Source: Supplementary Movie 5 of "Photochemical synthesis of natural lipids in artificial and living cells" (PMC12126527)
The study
The authors work on a light-driven reaction in water, meant to join a fatty-tail precursor (an NHPI ester) to a single-chain lysolipid carrying an acrylate group. The intended product is the two-chain phospholipid POPC. The full mixture also contains a reducing agent (BNAH) and a dye, eosin Y, as photocatalyst. They film such mixtures to see what structures are present and how they behave.

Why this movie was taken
It is a control. The mixture of NHPI ester 2b and lysolipid 1b is filmed under green light for 30 min with eosin Y left out. There are no living cells and no fluorescent marker. For this type of experiment, 1-2 µl of mixture in PBS is placed on a glass slide under a coverslip and imaged by phase contrast; the microscope's own light source, filtered to 530-580 nm, provides the green light. It is a single grey-scale panel with no printed clock or scale bar; frame interval and scale are not given.

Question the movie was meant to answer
What, if anything, changes in the precursor mixture during green illumination when the photocatalyst is absent?

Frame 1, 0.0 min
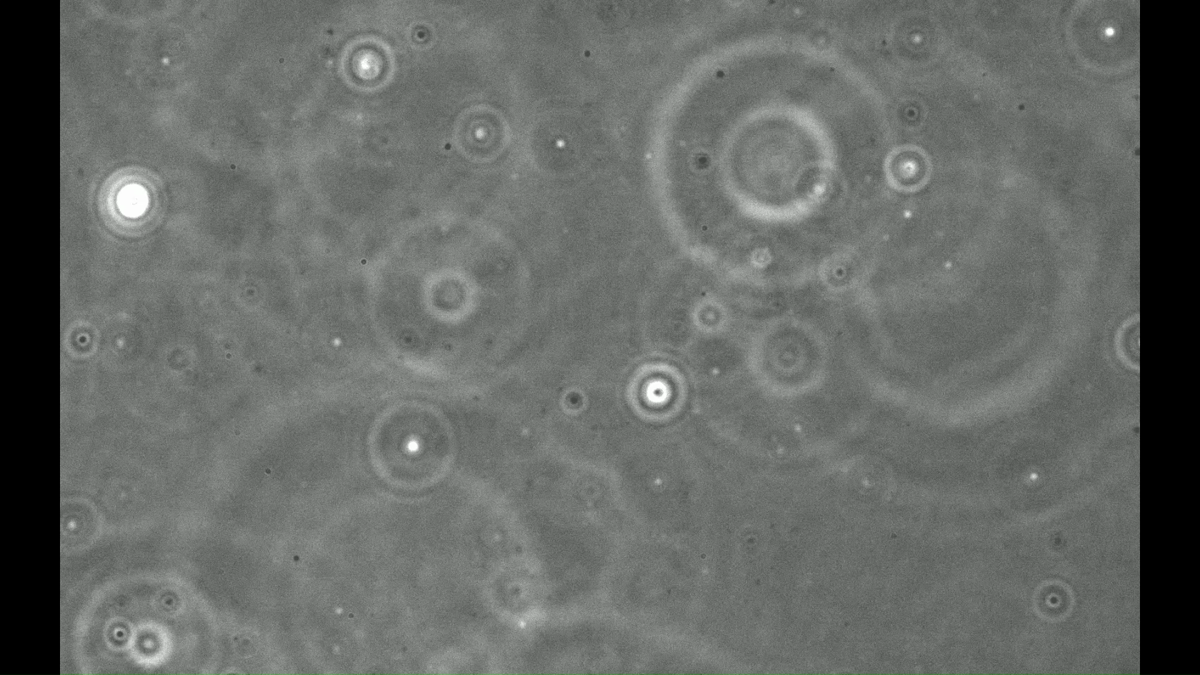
The system is a dispersion of lipid precursors in buffer, with no cells. Lysolipid 1b has a polar head and one fatty tail, a shape that generally favours micelles. NHPI ester 2b is greasy and poorly soluble in water, so it probably collects into oil-like droplets that the lysolipid coats and stabilises. In the full reaction, green-excited eosin Y, with BNAH supplying electrons, should drive reduction of the NHPI ester. The ester then loses CO2 and phthalimide, leaving a carbon radical that adds to the lysolipid's acrylate. The resulting two-chain POPC packs into bilayers and can form vesicles. Without eosin Y, nothing in the mixture should absorb green light strongly, so this control tests whether light, heating or simple ageing can remodel the precursors.

At the start, the precursors are already dispersed as separate particles of mixed size, from tiny specks to a few compact, strongly refracting bodies that are probably ester-rich droplets. Phase contrast reports refractive index, not composition, so that identity is a guess. The broad concentric halos are best read as diffraction from particles above or below focus, not membranes. I see no convincing thin-walled vesicle, although small ones would escape detection.

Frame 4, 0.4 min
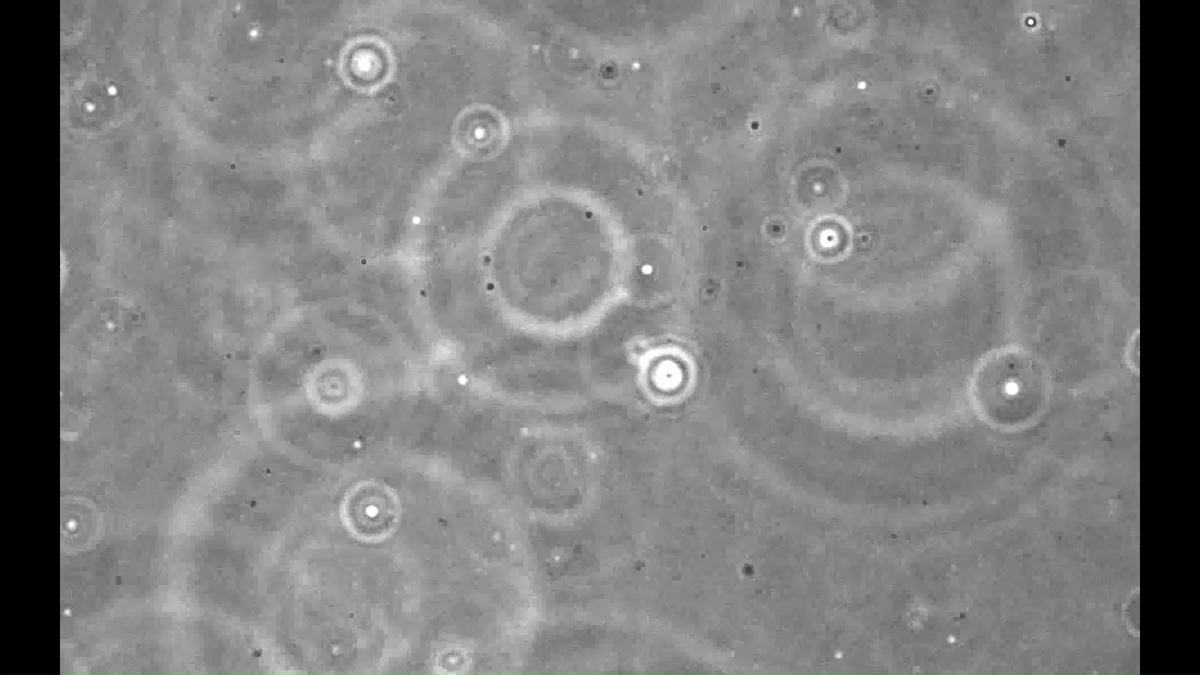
The precursor dispersion is being carried around by fluid flow and shows no sign of remodelling. Several suspended particles drift the same way, toward the lower left, and one of the largest refractile droplets leaves the field. Others barely move, including two droplets near the top and some dark specks, so these are probably stuck to the glass (the specks could also be dirt in the optics). Such shared drift suggests slow flow in the thin film, perhaps from evaporation or slight warming, with Brownian motion jostling the smallest particles.

The halos support the earlier reading: around single particles they shrink and widen again within a few frames, as expected from movement through the focal plane rather than growth. A small body now lies against the bright central droplet. This may be adhesion or merely overlap at different depths, and I see no fusion. No membrane-bound vesicle appears, consistent with no bilayer-forming product, though this is very early.

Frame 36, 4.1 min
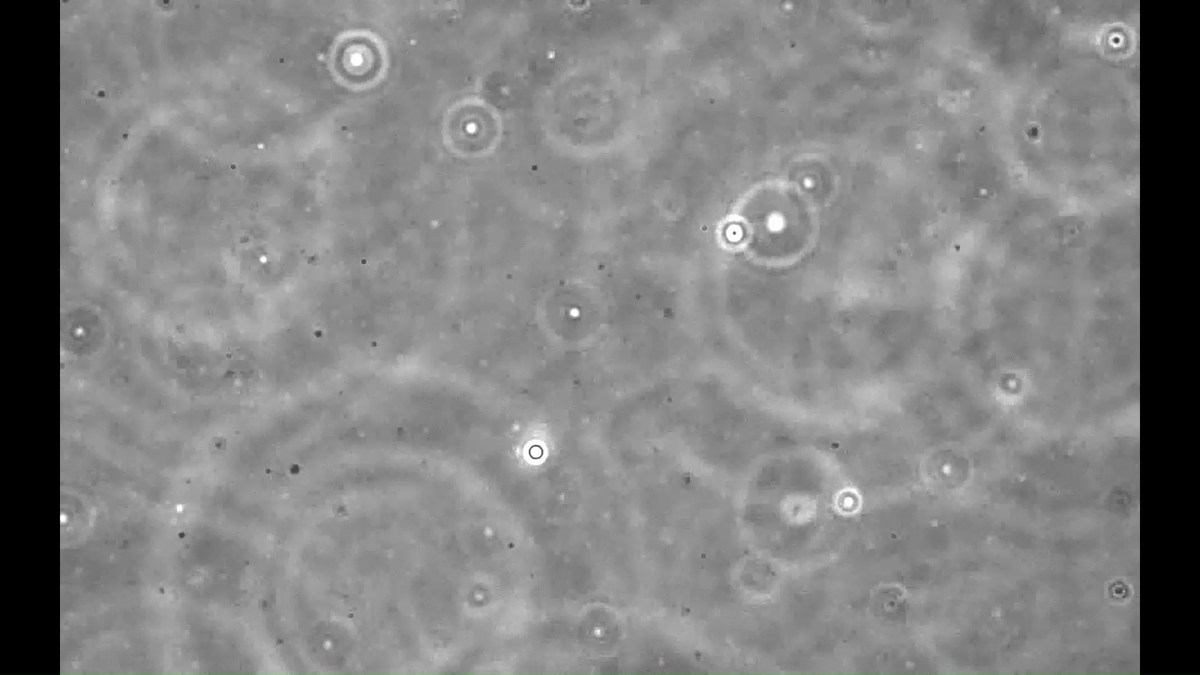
The precursor dispersion is still moving through the film without changing into another kind of structure. Most suspended particles are replaced from one moment to the next, so differences in number or size mostly reflect which particles are in view, not growth or loss. The bright central droplet keeps nearly the same place until about 2 min, then moves toward the lower left with increasing speed, as if weakly held near the glass and then carried off by flow. The compact body at 4.1 min is probably this droplet at another focal height, so its smaller look is no evidence of dissolution.

The small body beside it was gone by 0.9 min, which favours chance overlap or brief contact, though fusion cannot be excluded. Three smaller droplets stay put, probably stuck to the glass. Several broad halos also persist in place, so their sources are probably fixed to the glass or optics. No convincing vesicle appears, as expected if light alone makes little POPC.

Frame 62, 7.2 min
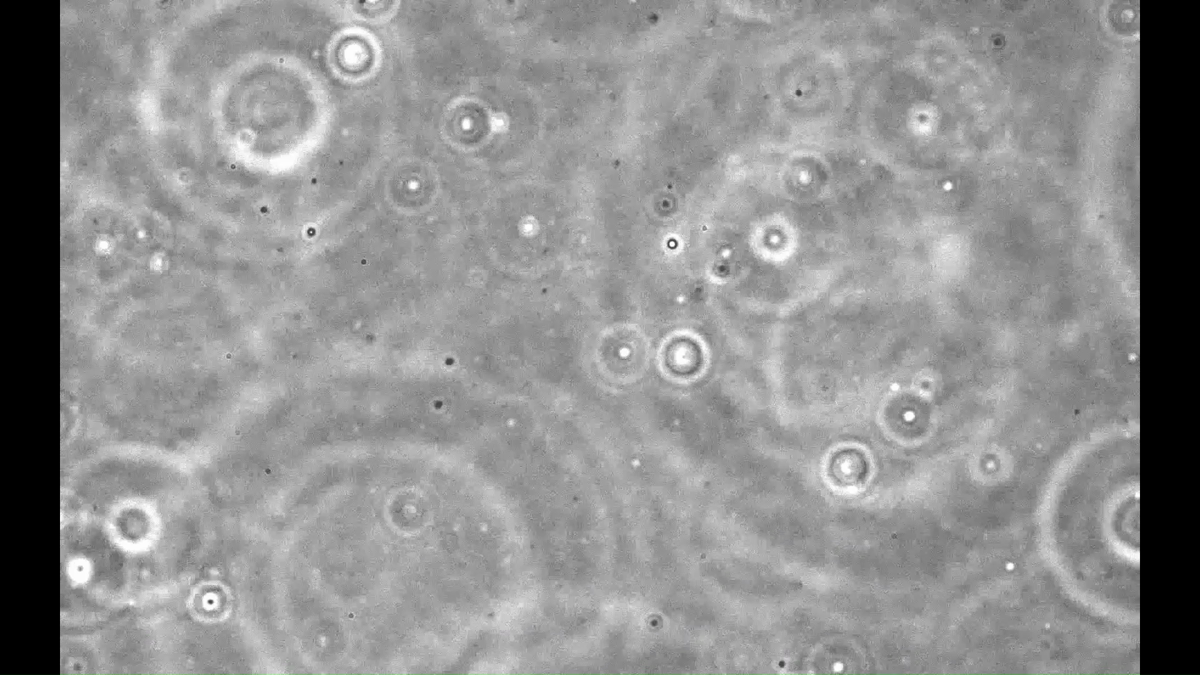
The lipid-precursor dispersion is still being stirred rather than converted, and its droplets now travel at clearly different speeds. The former central droplet drifts left until about 5.1 min, turns briefly back to the right, then moves left again in company with a large refractile droplet that has crossed the film toward it. Two other compact droplets linger, one creeping downward and one wandering around one spot, while the attached ones stay put. Slower flow near the glass and local currents would explain this spread.

The two large droplets give a real test of fusion. Their images overlap at 5.5 min, part, overlap again at about 6.2-6.5 and 6.8-7.0 min, and are separate between these encounters and at 7.2 min. At 6.1 min one of them is only a small rimmed body, probably at another height. Two bodies reappear each time, so they pass at different depths or touch without merging. Elsewhere, a defocused droplet's halo sweeps over an attached droplet and leaves it in place, so they probably lie at different depths.

More large droplets are in view, but this changes with the flow and need not mean growth. I see no convincing vesicle, consistent with little or no POPC forming without eosin Y.

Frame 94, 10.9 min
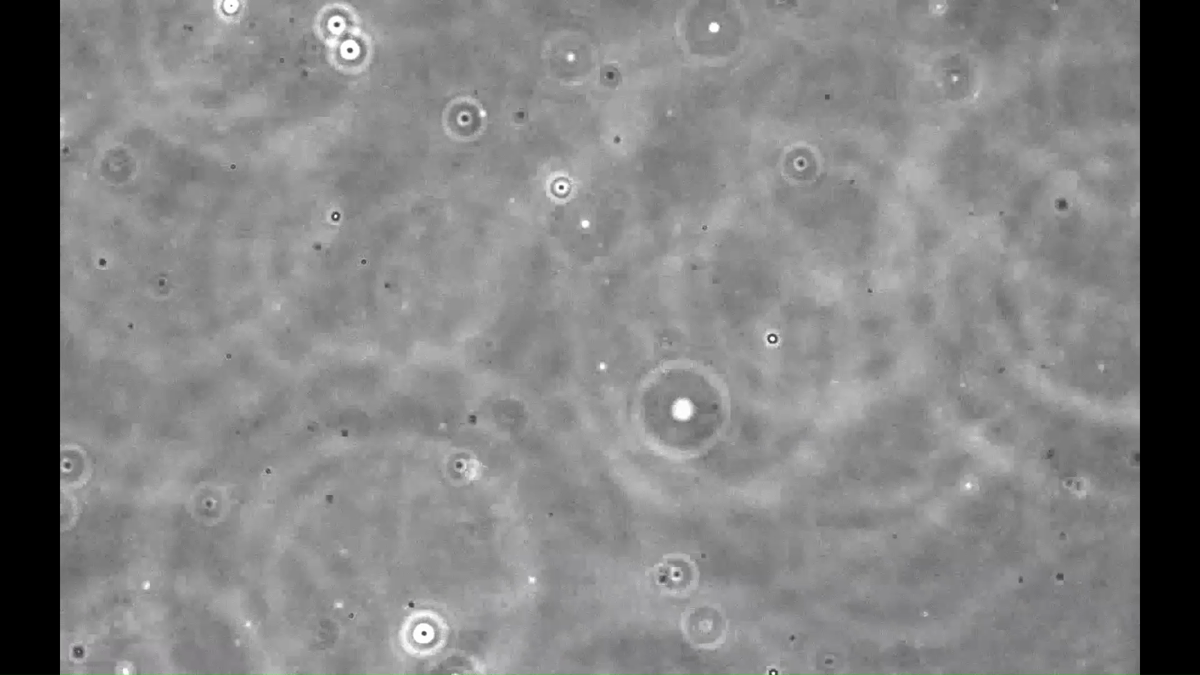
The precursor dispersion is still being transported, with no sign of conversion into a new kind of structure. Two large defocused droplets leave view, one down and out to the left by about 8.2 min and the other sinking at lower right by about 8.5 min, while a large refractile droplet near the centre wanders around one area until 10.4 min. The wider-haloed droplet there at 10.9 min is most likely the same one at another height, because it shifts only a little as the halo widens while a second droplet passes close by. It is no evidence of swelling.

The three attached droplets offer a better test because they can be followed throughout. They keep roughly their places, but their halos slowly narrow by about a fifth and their centres change from bright to dark. A shared focus drift explains this most simply, although a slow change in refractive index cannot be excluded.

Contacts end without fusion where they can be followed. A large droplet overlaps the central one at 7.6-7.9 min, has separated by 8.1 min and is carried down and to the left, both intact. At 10.9 min a second droplet overlaps an attached one, both still distinct. I see no convincing vesicle, consistent with little POPC forming without eosin Y.

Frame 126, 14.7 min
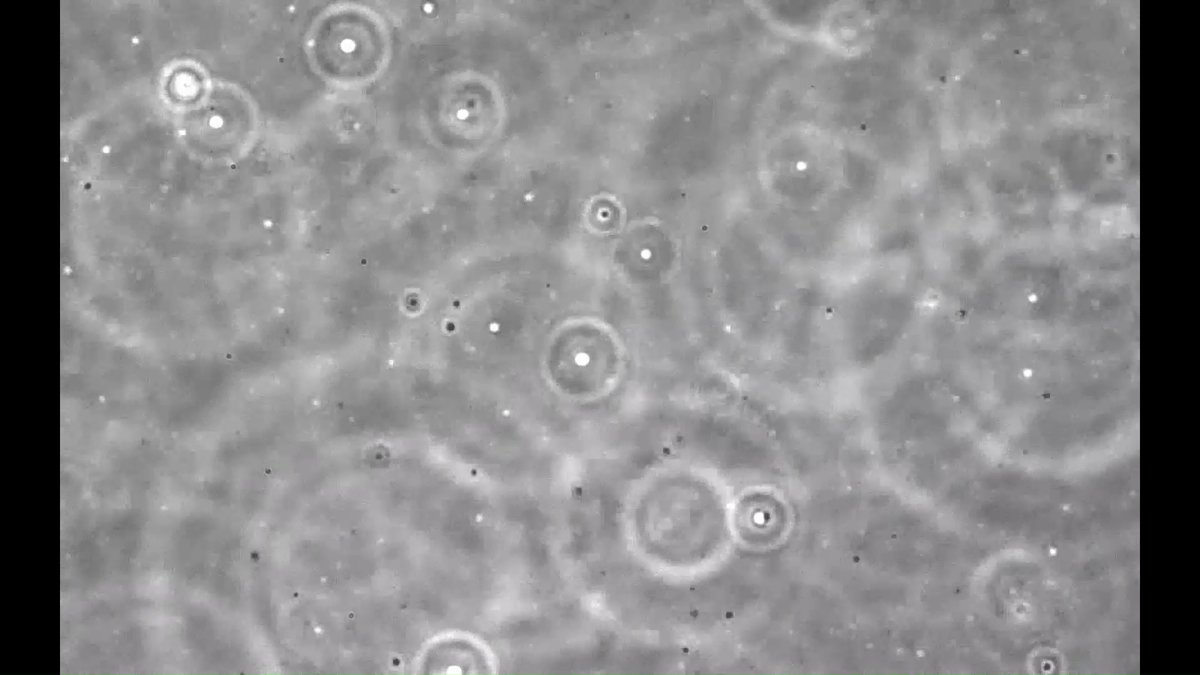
The precursor dispersion is still flowing without converting, and a focus change now clarifies an earlier ambiguity. The halos of the attached droplets narrow slowly until 14.4 min. Then, within one frame interval (14.4 to 14.5 min), all three switch from mostly dark to bright centres and their halos become about one and a half times wider. Their places stay the same, mobile droplets change too, and many more fine bright specks appear at the same step. Such an abrupt shared jump means the focus was shifted or reset, not that the droplets' refractive index changed. Several tiny fixed specks stay dark and sharp throughout, so they are probably dirt in the optics, not lipid.

The flow is not steadily leftward: the central and lower large droplets drift left until about 13 min, then back to the right. Slow, changing currents in the film would explain this.

The droplet overlapping an attached one at 10.9 min has separated by 11.5 min without fusing. The large, pale-centred ring could pass for a vesicle, but a smaller droplet lies across it from 14.1 to 14.6 min and emerges at its edge undisturbed, so a defocused droplet at another depth is likelier. I see no convincing evidence of bilayer formation without eosin Y.

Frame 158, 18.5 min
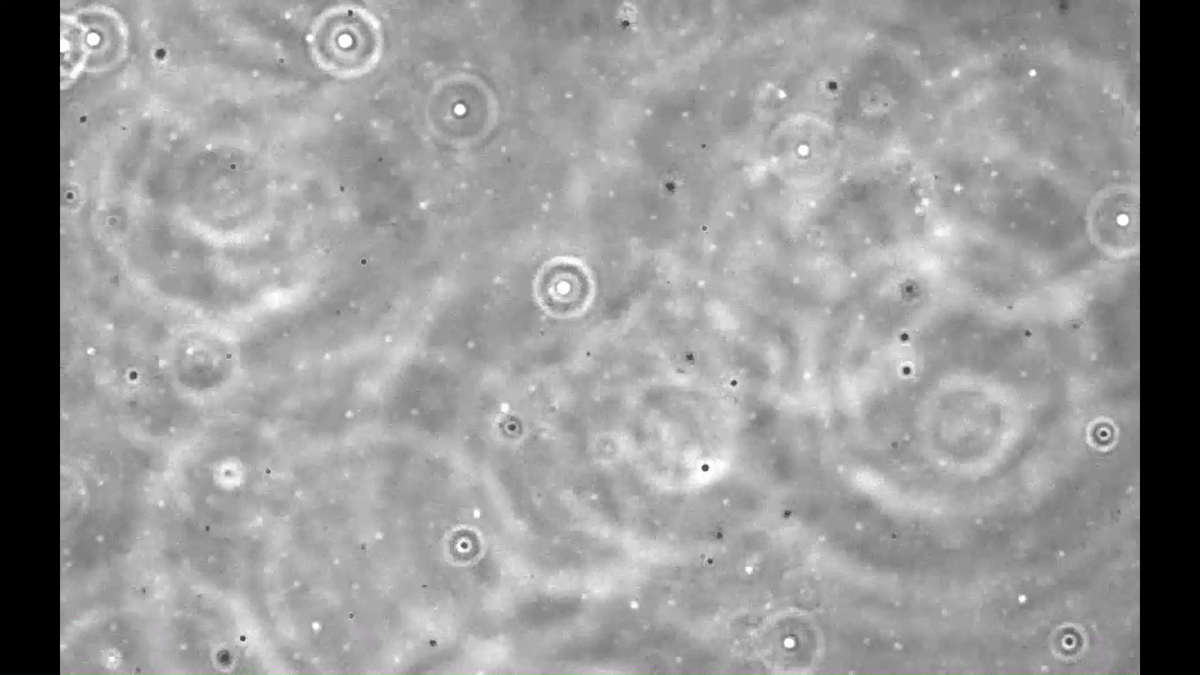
The precursor dispersion is still being carried and mixed, with no sign of conversion at 18.5 min. The large central droplet moves right and downward until about 16 min, then back left and upward, so the flow in the film has probably turned again. After 17.2 min its identity is uncertain. The droplet now near the centre may be a neighbour.

Two attached droplets hold position and keep bright centres, with only small halo changes that fit slight focus drift. The third has crept upward, mostly in the last minute, so it is probably tethered loosely rather than firmly stuck.

The pale ring touching a smaller droplet at 14.7 min is gone by 15.3 min, leaving no sign of fusion. Nested rings at 15.3 and 17.9 min resemble multilayered vesicles, but defocused droplets explain them better. More fine specks are visible now, which could reflect focus or newly arrived particles rather than new assembly. I still see no convincing vesicle without eosin Y.

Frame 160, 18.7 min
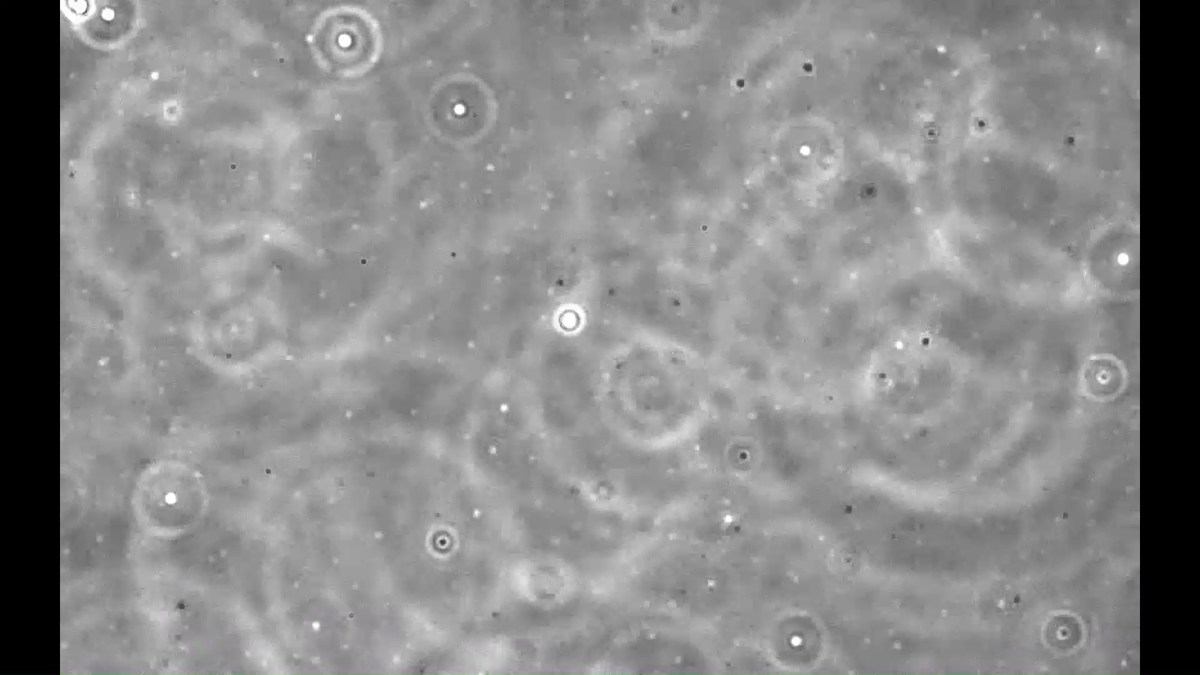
The precursor droplets keep moving over these few seconds, including up and down through the film, without converting into another structure. The central droplet moves downward, mostly by 18.6 min, and changes from a bright spot with broad rings to a compact body with a thin dark rim. Three droplets near the top hold position and look almost unchanged, so the focus was probably steady and the central droplet itself moved in depth, if it is the same droplet.

That rim could pass for a vesicle membrane, but the bright interior and strong halo better fit a refractile, probably ester-rich droplet near focus. A similar dark-rimmed body appears briefly at the upper left edge.

The drift is no longer shared: a droplet near the right edge moves upward, while one at lower left moves down and left. Local currents or different depths probably explain this. I see no fusion, budding or convincing vesicle, so light alone still produces no detectable remodelling.

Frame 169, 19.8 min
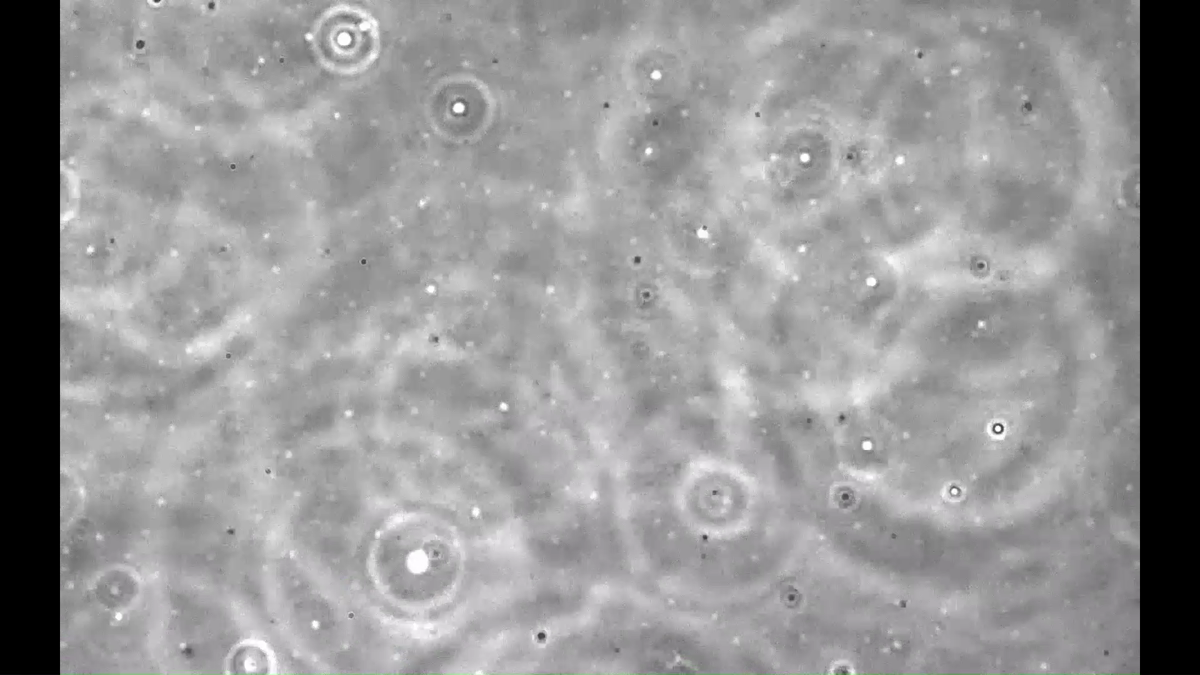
The precursor dispersion is still being rearranged by flow, including vertical motion, without converting. The rimmed central droplet looks smaller by 19.1 min. A droplet in nearly the same place has a bright core and broad ring at 19.3 min, then a wider halo at 19.5 min. If it is the same droplet, this sequence supports movement through the focal plane over a membrane that forms and dissolves. None remains there at 19.8 min, when it has probably been carried away.

A ringed droplet to its right drifts mainly left and slightly down, its halo narrowing and then widening, so lateral flow continues alongside depth changes. The three attached droplets look nearly unchanged, so a shared focus shift cannot explain this. The loosely tethered one has moved slightly back down.

A large droplet has entered low in the field and moved left. At 19.8 min a small ringed body overlaps it, but both remain distinct, so I see no fusion. No convincing vesicle appears, and nothing suggests that light alone makes detectable POPC.

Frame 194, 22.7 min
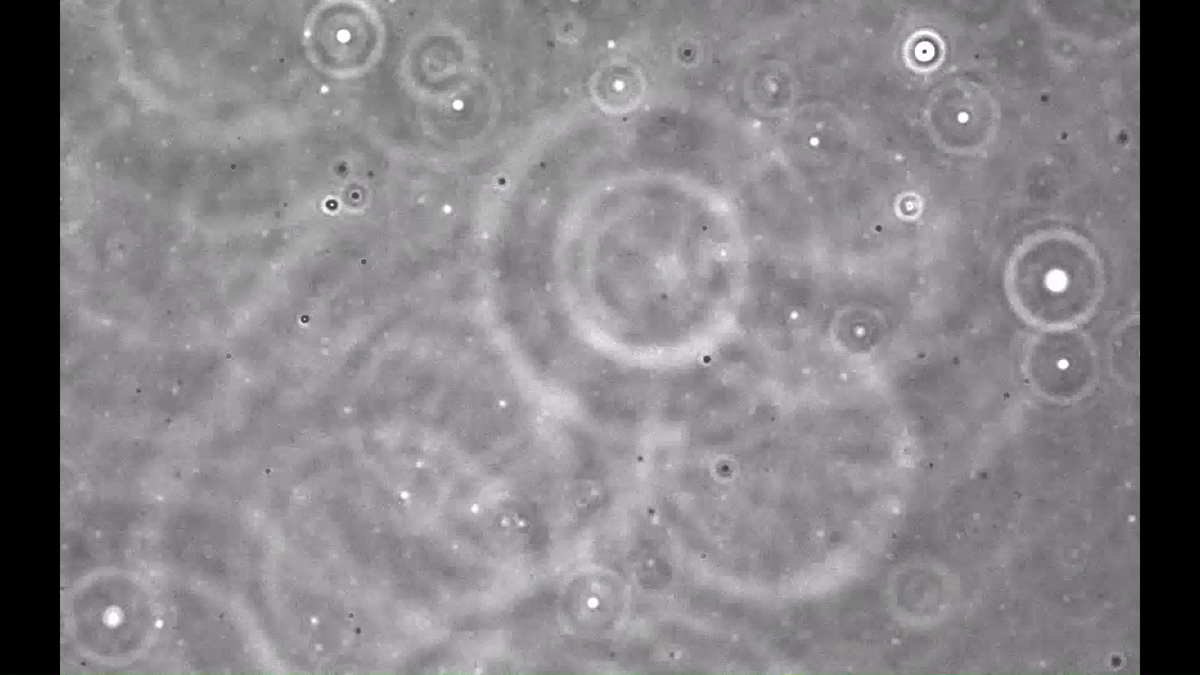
The precursor dispersion is still being carried by flow, which now runs mainly leftward on the right side of the film, and nothing converts. The ringed droplet right of the lower-left one becomes the bright-cored droplet at 20.2 min. It then moves left and down and passes out at the bottom of the field by about 21.8 min.

Two very broad halos also drift left at similar rates. The upper one sharpens into a double ring between 21.2 and 21.8 min and now resembles a giant vesicle. However, it grew out of a vague halo, and specks lie across it undisturbed. A droplet well outside the focal plane therefore explains it better than a bilayer. Its motion also shows that not every broad halo comes from a source fixed to the glass or optics.

One lasting change can be separated from focus. At about 22 min the attached droplets' halos are as wide as they were at 2-4 min, yet about four times as many fine specks now stay fixed to the glass. Small precursor particles have probably settled and stuck, which needs no reaction. At 22.4-22.5 min the focus jumps again and both fixed halos widen at once.

Two attached droplets hold position, while the loosely tethered one creeps upward again. A defocused body overlaps one attached droplet, and the two remain distinct. I see no fusion or convincing vesicle.

